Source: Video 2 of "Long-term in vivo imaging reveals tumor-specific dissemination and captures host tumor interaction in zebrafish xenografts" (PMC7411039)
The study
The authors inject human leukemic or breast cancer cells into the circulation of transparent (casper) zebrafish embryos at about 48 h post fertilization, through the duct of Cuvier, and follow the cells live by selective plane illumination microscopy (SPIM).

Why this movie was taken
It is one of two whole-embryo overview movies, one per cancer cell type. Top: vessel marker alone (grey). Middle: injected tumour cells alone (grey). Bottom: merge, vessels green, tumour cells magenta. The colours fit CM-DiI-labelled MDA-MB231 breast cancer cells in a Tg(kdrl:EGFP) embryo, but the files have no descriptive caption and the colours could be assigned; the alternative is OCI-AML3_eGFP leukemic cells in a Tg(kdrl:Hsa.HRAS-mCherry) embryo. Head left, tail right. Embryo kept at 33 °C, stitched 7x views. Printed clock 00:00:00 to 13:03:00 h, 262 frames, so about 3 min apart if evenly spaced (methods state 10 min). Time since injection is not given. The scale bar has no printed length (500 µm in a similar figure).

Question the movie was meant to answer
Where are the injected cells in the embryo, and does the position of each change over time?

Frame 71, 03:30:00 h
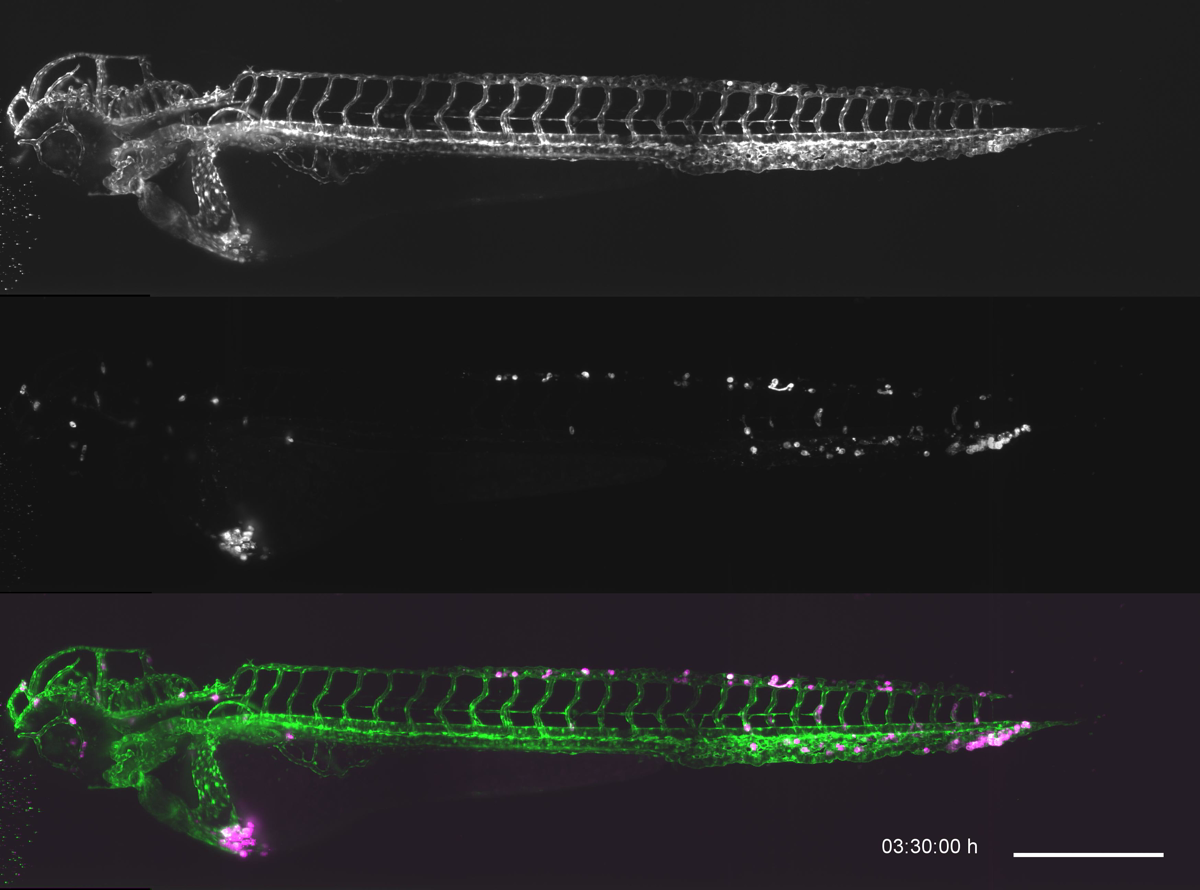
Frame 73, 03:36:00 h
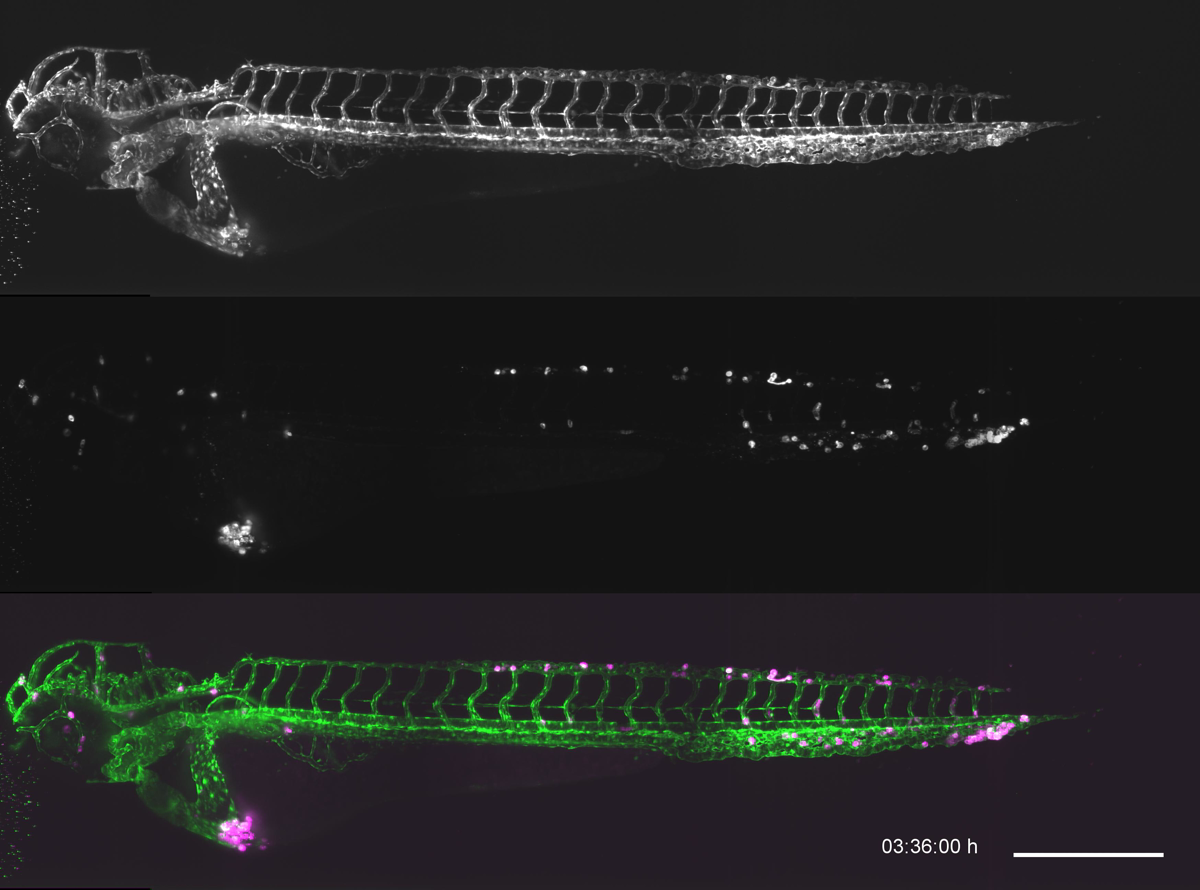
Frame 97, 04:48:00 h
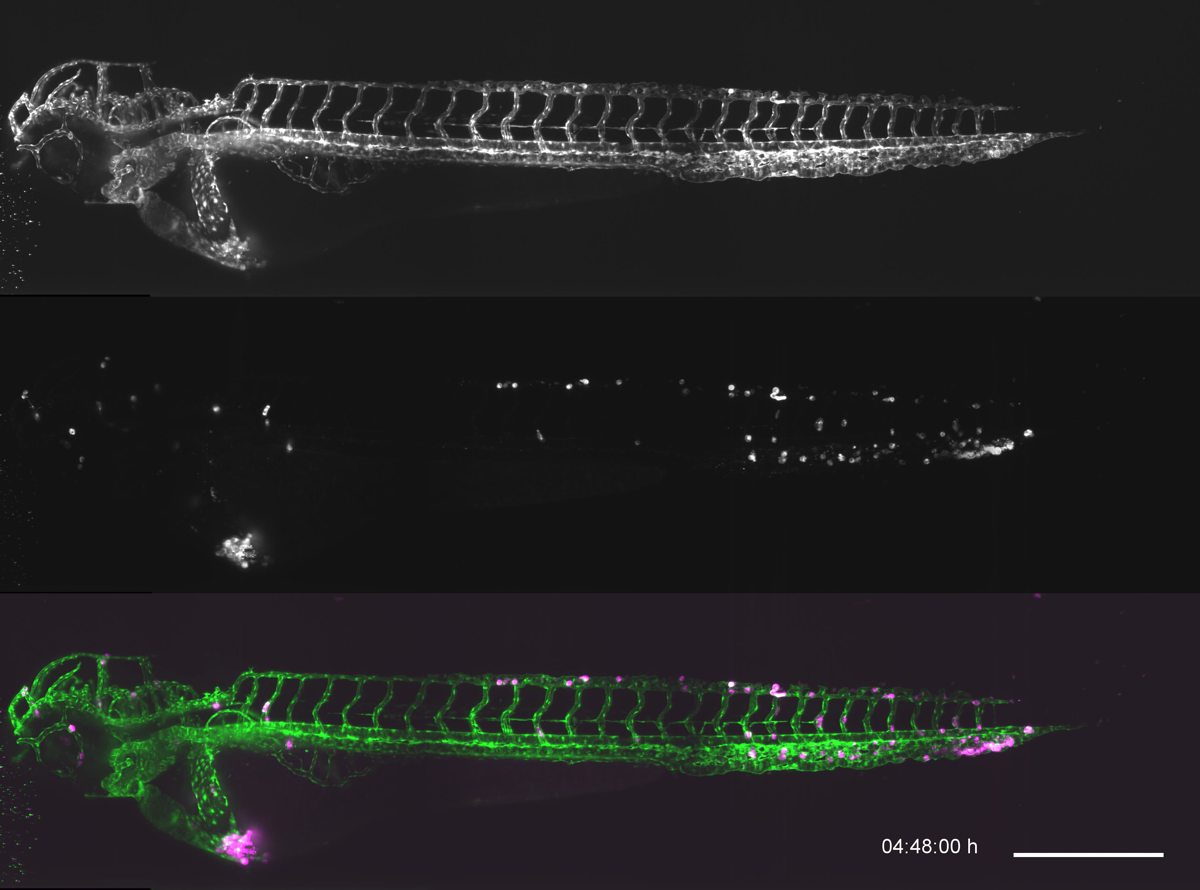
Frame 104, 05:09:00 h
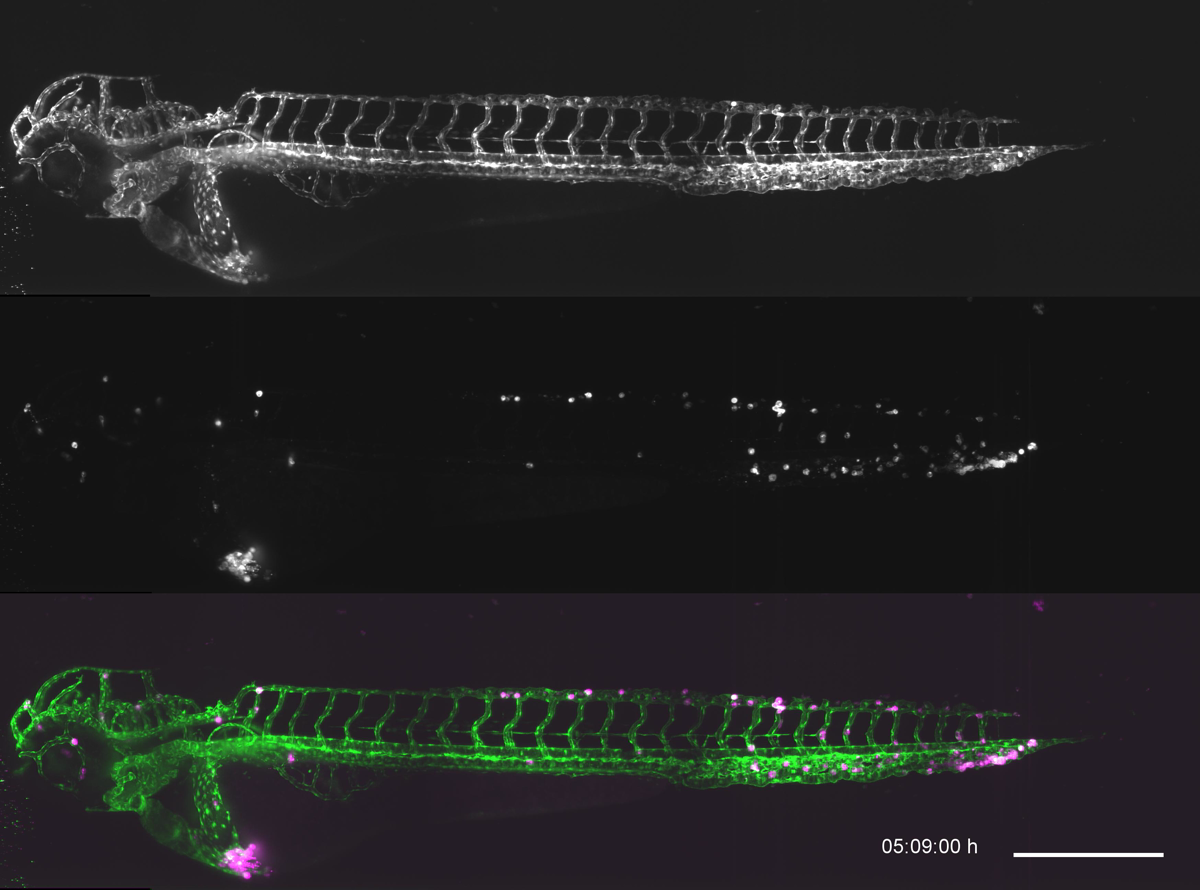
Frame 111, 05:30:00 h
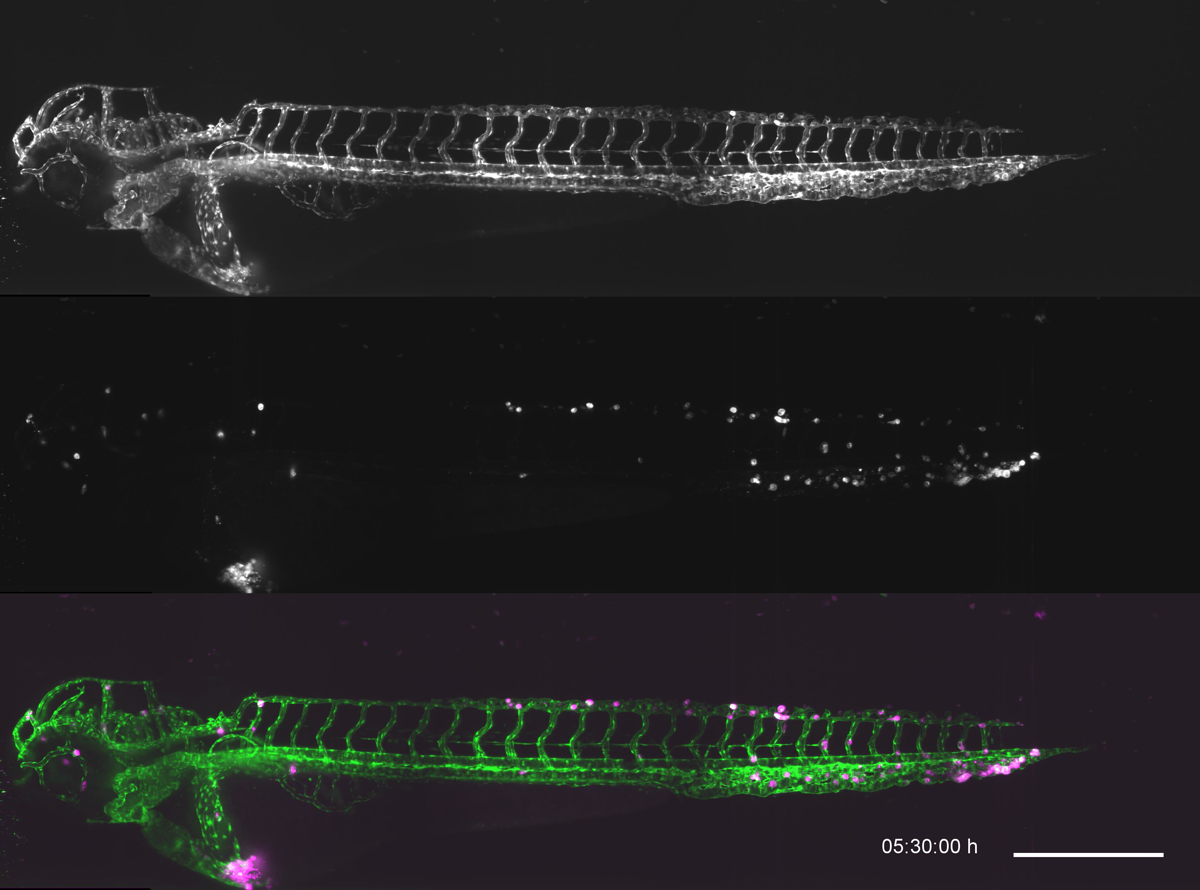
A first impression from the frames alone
Tumour cells in tail segmentals change from rods to rounded bodies mid-vessel, and one stays to the end. Seen: at 03:21-04:06 elongated cells lie partway up tail segmentals. By about 04:48-05:09 the cells at this level look compact and round, and one apparently remains at mid-height through 13:03, while another climbs away late. Elsewhere in the movie, cells wedged in segmentals are rods and eventually move. Inference: a cell that stays round in a narrow vessel may have left the lumen, may sit in a locally widened vessel, or may be dying. This makes it a better candidate site for extravasation than most others here, although the overview cannot show it.

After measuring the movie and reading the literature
Tumour cells stuck in small vessels slowly round up
In one zebrafish embryo, three breast cancer cells lodged as rods in small tail vessels shortened into balls over one to several hours and two of them stayed to the end; they still lined up with the vessel, but this flat overview cannot show whether they were inside it.

Breast cancer cells carried into a zebrafish embryo's narrow segmental vessels often look like rods. The question was whether rods that turn into balls partway up a tail segmental are likely to have left the vessel. That cannot be tested directly: the movie is a projection, left and right vessels overlap, and there is no flow tracer or death reporter.

The shape change is real. After drift correction, 3 of 3 clear rods followed in the lower tail segmentals became compact. Two shorten from 42 to 22 µm and from 60 to 21 µm, finish near 07:30-07:50, not by 05:09 as first read, and remain at 13:03. The third rounds by about 05:18, rests, then climbs. Their tracks have no gaps. The cells were picked by eye in one embryo, and a faint rod higher up stayed a rod for over three hours.

The reading that rounding marks a good candidate for exit is not supported. All three cells stay on the vessel line, with vessel signal around them and no visible protrusion. In Movie 3 one cell of this line stays round inside a vessel outline for 11 hours, with two more round or oval in a neighbouring vessel. The source describes extravasation as the reverse change, round to protruding, and states that non-migrating breast cancer cells in segmentals are round and compact. Its Fig. 1c shows one cell retracting its arm and becoming compact within two hours. Ordinary arrest with retraction fits best, as an inference.

Several measurements do not fit neatly. The two late climbers move while round, so round is not the same as arrested. One cell re-lengthened once. One more than doubled in brightness before it finished rounding, which I cannot explain and which leaves an overlap of two cells open. Another faded, but a stationary neighbour faded too. Shape and speed are only weakly linked.

The vessel is the loose end. Around one cell it forms a bulb and narrows above from 6.8 to 3.3 px; under another it widens from 3.9 to about 9.5 px. One comparison vessel was steady, another widened as well, and colour bleed is 0.16-0.3. A published study says endothelial remodelling around tumour cells does not occur in segmentals (PMC8222393), so a true local response would matter, but it is not shown here.

Verdict: a sound observation with corrected timing, whose main point is already in the source paper. New here is only a time course in three cells, and two round cells that later climbed.

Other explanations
1. Extravasation or endothelial wrapping (about 15%). For: C lies in a bulb-like outline with narrowing above, and wrapping is known elsewhere in zebrafish (PMC8222393). Against: 0 of 3 cells A-C shifts off the vessel line or shows a protrusion at this resolution; PMC8222393 states that remodelling does not occur in ISVs; the source describes extravasation as round to protruding. Not excluded in projection.
2. Dying cells (about 7%). For: A's light falls 5851 to 3624 and its thresholded area about halves. Against: stationary E also falls (5845 to 3993, then 4476), no fragments seen, B moves again. Untested without a reporter.
3. Two cells read as one (about 8%). Replacement is ruled out by gap-free tracks, but overlap is not. C's light rises from 1357 (f56-62) to 2994 (f104-112), then 2232-2802; this is unexplained and could be entry of a second cell, depth or compaction. A shows a bright core in a dimmer body at f101. A bright cell touches A's lower end at f74-77 and one is seen above A at f78 with A unchanged: opposite-side vessel or a passable lumen.
4. Drift, focus or display artefact: drift is large but corrected, and neighbours in the same frames keep different shapes; rejected for the shape change, not for vessel width.

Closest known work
Nearest: PMC7411039 (source, opened). Same cells, same two shapes, and round when not migrating. Left as new: only the per-cell time course in 3 cells and two round cells that later climb.
PMC8222393 (opened, passages): arrested cells in 48 hpf embryos are pocketed by endothelium by 3-9 h; it says remodelling does not occur in ISVs. No rod-to-ball timing in the passages read.
PMC4277486 (opened, passages): HeLa emboli covered by endothelium in the caudal artery; clusters, confirmed exit.
PMC8495265 (opened, passages): osteosarcoma clusters leave by vessel remodelling; clusters, confirmed exit.
PMC6370915, PMC4328143, PMC11327030: not opened (abstract openings only), rounded amoeboid states in other settings.

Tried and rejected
- "Rounder means slower": over six tracked cells, 18-min speed was 11.7 µm/h (30 windows, AR >1.7) and 4.2 µm/h (132 windows, AR <1.35), Spearman 0.20. Windows within a cell are not independent, drift residue contributes, and B and F climb while round; not used as support.
- Half-maximum vessel widths were distorted by bright endothelial nuclei; a fixed threshold with comparison vessels still left A ambiguous. Rows at A y157-160 contain a horizontal vessel; ctl945 overlaps C's vessel. Both were left out.
- Colour bleed: only the passing cell at f77-79 was usable (slope 0.16-0.17, ratio 0.29-0.31); frames 53-56 gave no usable value.
- A's fading as death: not specific, E fades too.
- My earlier wording that movement after rounding is "proved": narrowed to 2 observed cells.

